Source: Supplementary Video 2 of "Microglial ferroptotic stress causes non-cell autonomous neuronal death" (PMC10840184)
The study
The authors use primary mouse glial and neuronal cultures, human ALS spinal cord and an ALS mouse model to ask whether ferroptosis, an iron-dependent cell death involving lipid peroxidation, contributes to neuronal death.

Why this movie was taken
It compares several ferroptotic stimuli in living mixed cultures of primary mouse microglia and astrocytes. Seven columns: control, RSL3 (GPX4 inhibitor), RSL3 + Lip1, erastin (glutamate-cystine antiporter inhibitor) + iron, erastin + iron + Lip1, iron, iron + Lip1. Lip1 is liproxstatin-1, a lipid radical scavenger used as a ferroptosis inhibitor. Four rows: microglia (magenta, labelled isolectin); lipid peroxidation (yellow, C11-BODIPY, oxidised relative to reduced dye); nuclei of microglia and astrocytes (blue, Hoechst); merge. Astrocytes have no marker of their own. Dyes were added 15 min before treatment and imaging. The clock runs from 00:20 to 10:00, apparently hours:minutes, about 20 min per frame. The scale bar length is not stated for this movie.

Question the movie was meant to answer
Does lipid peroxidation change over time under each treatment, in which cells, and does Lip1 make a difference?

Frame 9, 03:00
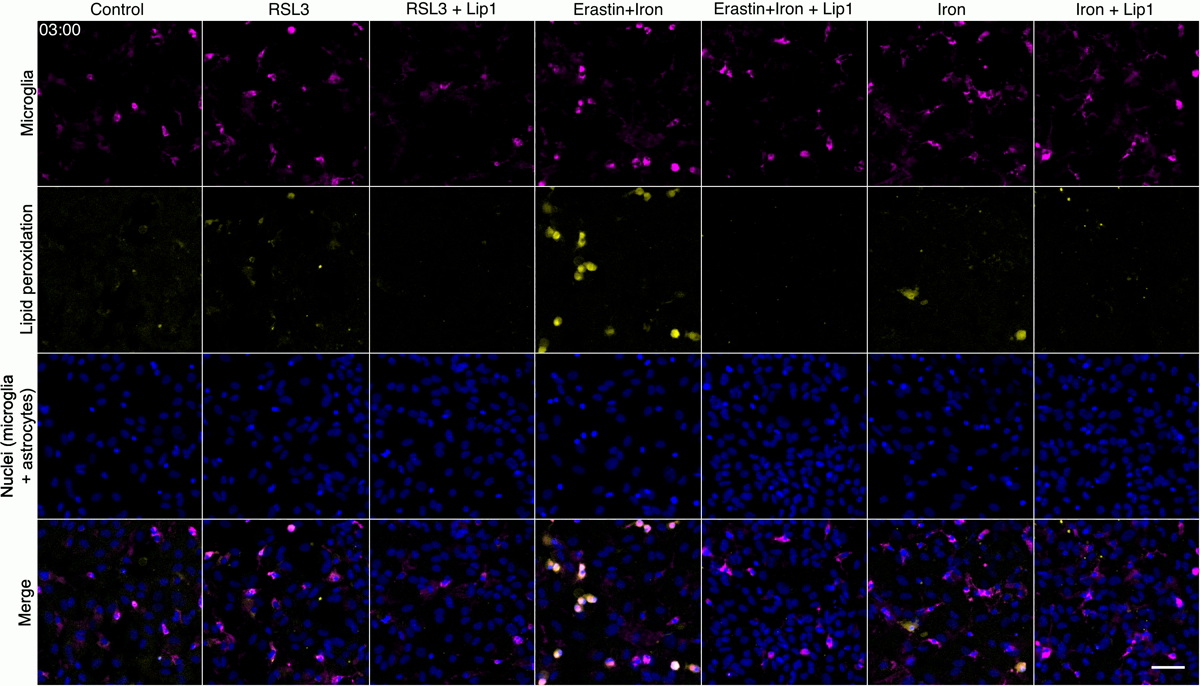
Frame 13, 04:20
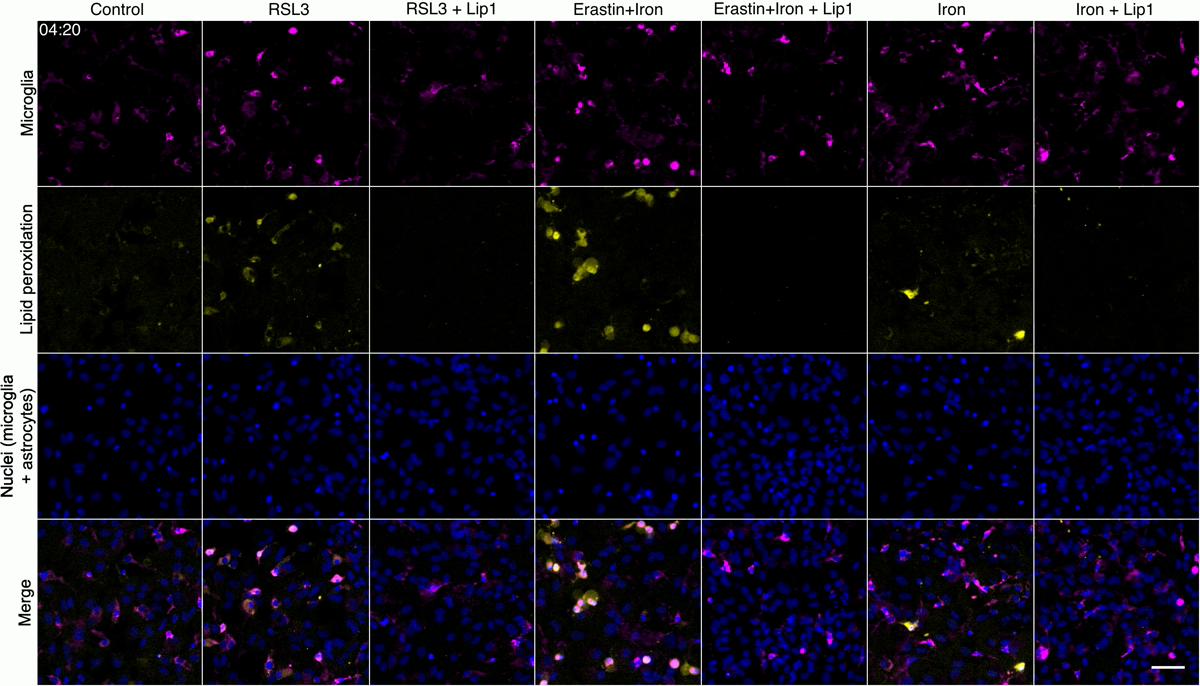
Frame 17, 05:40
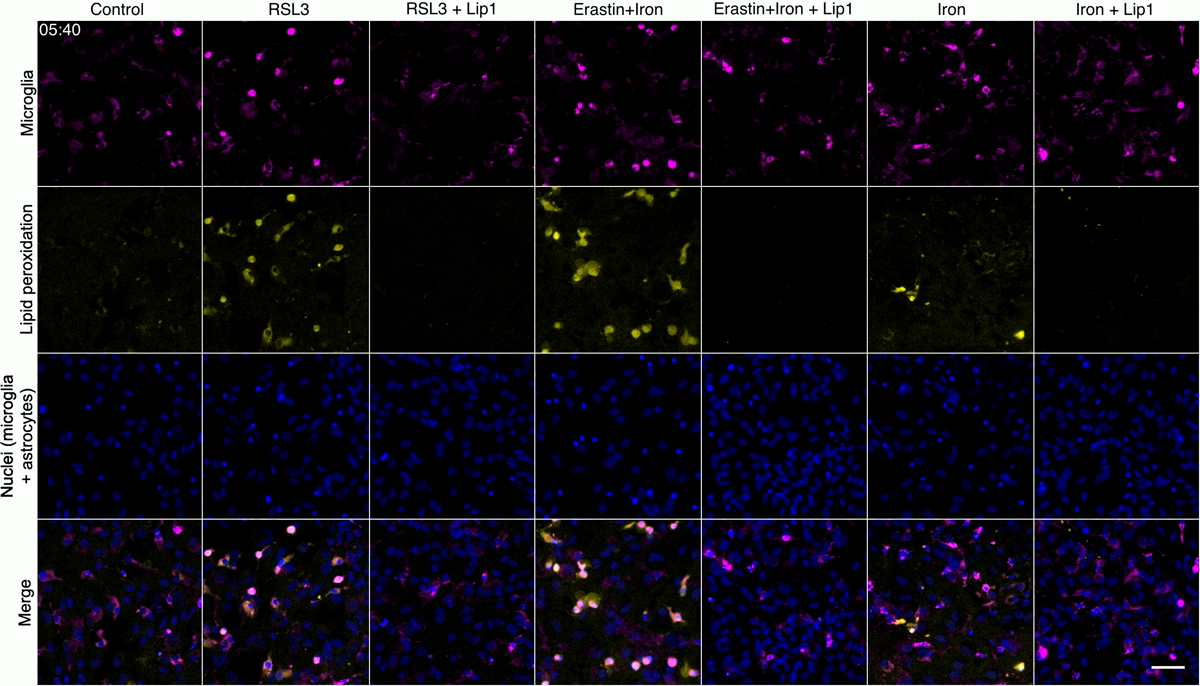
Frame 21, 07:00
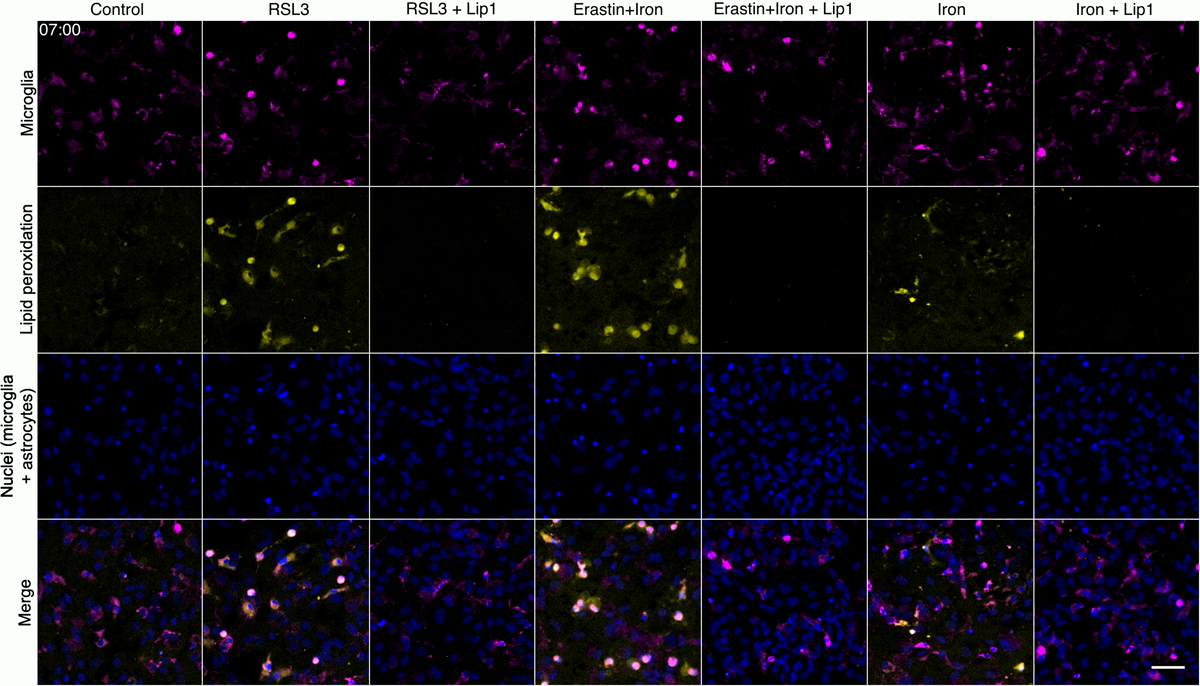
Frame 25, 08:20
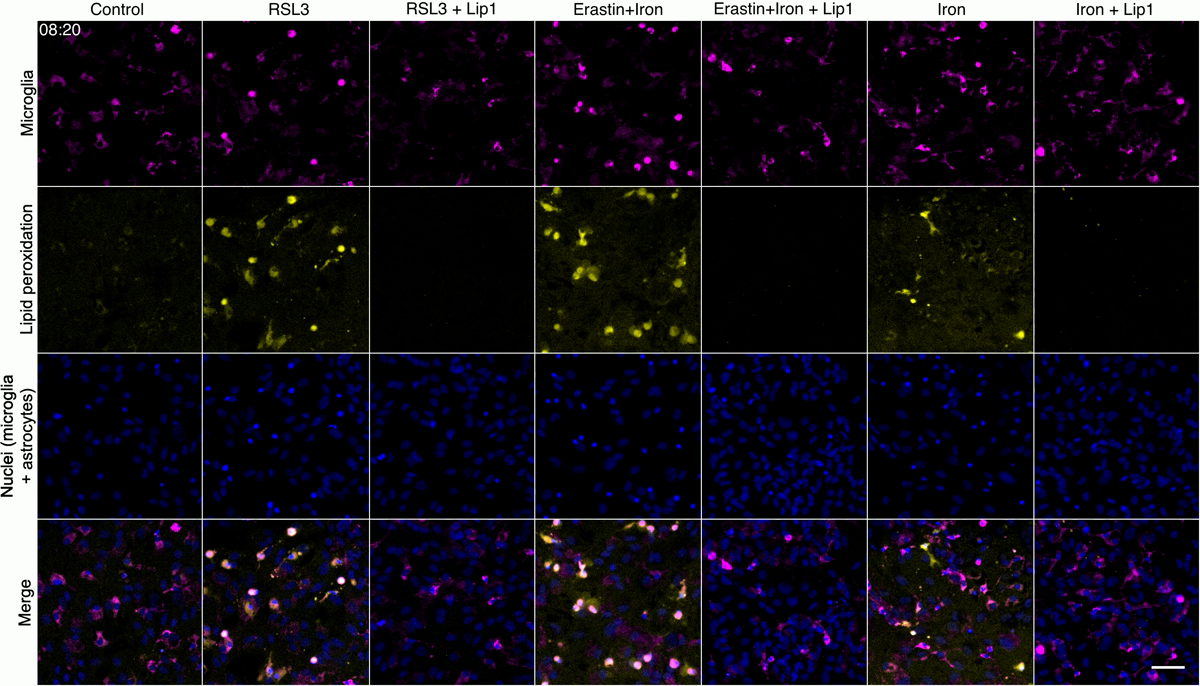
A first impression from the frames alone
Living microglia appear to pull apart and take up the lipid of a heavily oxidised cell but leave its nuclear remnant. Seen: the round oxidised cell loses its outline by 03:00, is drawn into strands and pieces from about 04:40, and its non-nuclear material comes to lie over isolectin-positive cells (about 15% at 04:20 to 90% by 08:20 in the earlier notes). One microglion then stretches away with oxidised material inside its outline. A compact bright body at the old nucleus stays in place to the end. Known: macrophages can recognise oxidised phosphatidylethanolamine on ferroptotic cells. Inference: piecemeal removal of cytoplasm and membrane, resembling trogocytosis, rather than engulfment of a whole corpse. The sequence was not part of the question the movie was made to answer.

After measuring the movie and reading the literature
Two microglia seem to pull an oxidised cell apart
In one dish of mouse brain support cells given iron, one heavily oxidised and probably dead cell breaks into pieces that come to lie over two neighbouring microglia, while the compact body holding its nucleus stays behind.

First, what could not be tested: the movie has no z-sections, death dye, lysosomal dye or microglia-free iron control. Uptake, death and the pulling force are therefore inferred. The sequence is one event, in 1 of 3 oxidised cells followed in the iron-alone column.

When a brain cell dies by ferroptosis, something must clear its oxidised lipid. Here the target is a round cell with little isolectin and a small bright nucleus present from frame 1. Oxidised dye fills it from 01:20, first sparing the nucleus, then covering it by about 03:00-03:40. It could be an isolectin-poor microglia, but its type is unmarked.

Two isolectin-positive bodies lie nearby, one at the left and one reaching down from above. From 04:40 the oxidised material is drawn toward both. One piece at 04:20 is four at 05:40. Over that time signal at the nucleus halves (10,963 to 5,528) and signal outside more than doubles (5,767 to 13,044) with a nearly flat total, which is redistribution more than new oxidation. Non-nuclear material over isolectin-positive pixels rises from 7% to 65% at 05:40 and 95% at 08:20, against 6-8% for shifted masks. Between frames 14 and 17 local isolectin-positive pixels go from 6 to 53 units and others from 6.5 to 9.8. The nuclear body stays to 10:00.

Several results limit this. No isolectin-positive pixels above threshold lay within 15 px of the nucleus at frames 11-14, so contact before the tearing rests on dimmer signal. Isolectin over the corpse core also rises. The material follows the upper cell's outline (r about 0.8, shared ROI) but not its tracked nucleus (r = -0.56). The signal later fades, but so does an untouched-looking corpse, so digestion cannot be claimed. A third oxidised cell changes shape with almost no isolectin overlap until the last frame. The second corpse stays whole for over six hours, which argues against a stage artefact.

None of four other movies repeats it; the BSO cell loses overlap, 0.94 to 0.50.

The source text, Fig. 2 and supplement legends do not describe clearance; the images of Supplementary Fig. 5 were not seen. In fly embryos several macrophages pull ferroptotic corpses apart and take the debris, so the behaviour is known. What is left is one mammalian glial example that spares the nuclear body. Piecemeal phagocytosis of a corpse is the better name than trogocytosis. Fast confocal stacks with a target label, a lysosomal dye and microglia-free controls would decide.

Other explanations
1. Material lies above, below or stuck to the microglia. About 10%. For: no z data. Against: pixel correlation rises to about 0.7, shared ring shapes and shifts at frames 26-30.
2. Microglia oxidise their own lipid where they touch the corpse (propagation, PMC8007748, abstract only). About 10%. For: iron present, field background rises 0 to about 15. Against: continuous strands, loss from core matched by gain outside, total nearly flat. May add to late signal.
3. The pieces are the corpse's own retraction or blebs that acquire isolectin. About 8%. For: no isolectin-positive pixels above threshold within 15 px before frame 15, isolectin over the core rises, and the top oxidised cell changes shape with isolectin overlap 0-0.07 at frames 23-29 (0.23 at frame 30). Against: dimmer isolectin processes and the two bodies are visible nearby before frame 14, and the pieces take on the microglial outline and movement.
4. Bleed-through, drift, splicing, saturation. Under 2%. At frames 11-13 an oxidised core near 200 gives an isolectin signal of only about 24-28.

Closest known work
Nearest, opened: PMC11392819, Drosophila embryos. Macrophages engage ferroptotic corpses but internalise them whole less than 10% of the time within 1 h; several pull at one corpse, deform and burst it, then clear debris. Same: several phagocytes, deformation, fragments, no whole engulfment. Differs: fly, wound or UV death, minutes, annexin V cargo. Left as new: one mammalian glial example with a nuclear body left behind.
PMC6368547 (opened): human macrophages engulf ferroptotic Jurkat cells less efficiently than apoptotic ones; it notes no nuclear condensation in ferroptotic cells, a caution about this target's small bright nucleus.
PMC8185102 (opened): oxidised phosphatidylethanolamine and TLR2; no hit for microglia or fragments.
PMC12827969 (opened): macrophages adhere to and rescue ferroptotic cells; no fragment uptake in passages read.
PMC4553390 (opened): zebrafish microglia take up debris of UV-killed neurons.
Abstract only: PMC8007748, PMC9837165, PMC12716991, PMC11527359.

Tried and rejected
- General peroxidation of all microglia at that time: rejected as main cause.
- Large adjacent nucleus as the target's: rejected, the hole sits on the small bright nucleus.
- Co-motion with the upper microglion's nucleus: failed, r = -0.56; co-movement rests on the isolectin outline and a shared ROI.
- Digestion of the material: not claimable, the lower-right corpse fades too.
- Top oxidised cell as a second example: rejected, almost no isolectin overlap.
- BSO cell as a repeat: rejected, overlap falls from 0.94 to 0.50.
- First Video 5 overlay had wrong row offsets; redone.

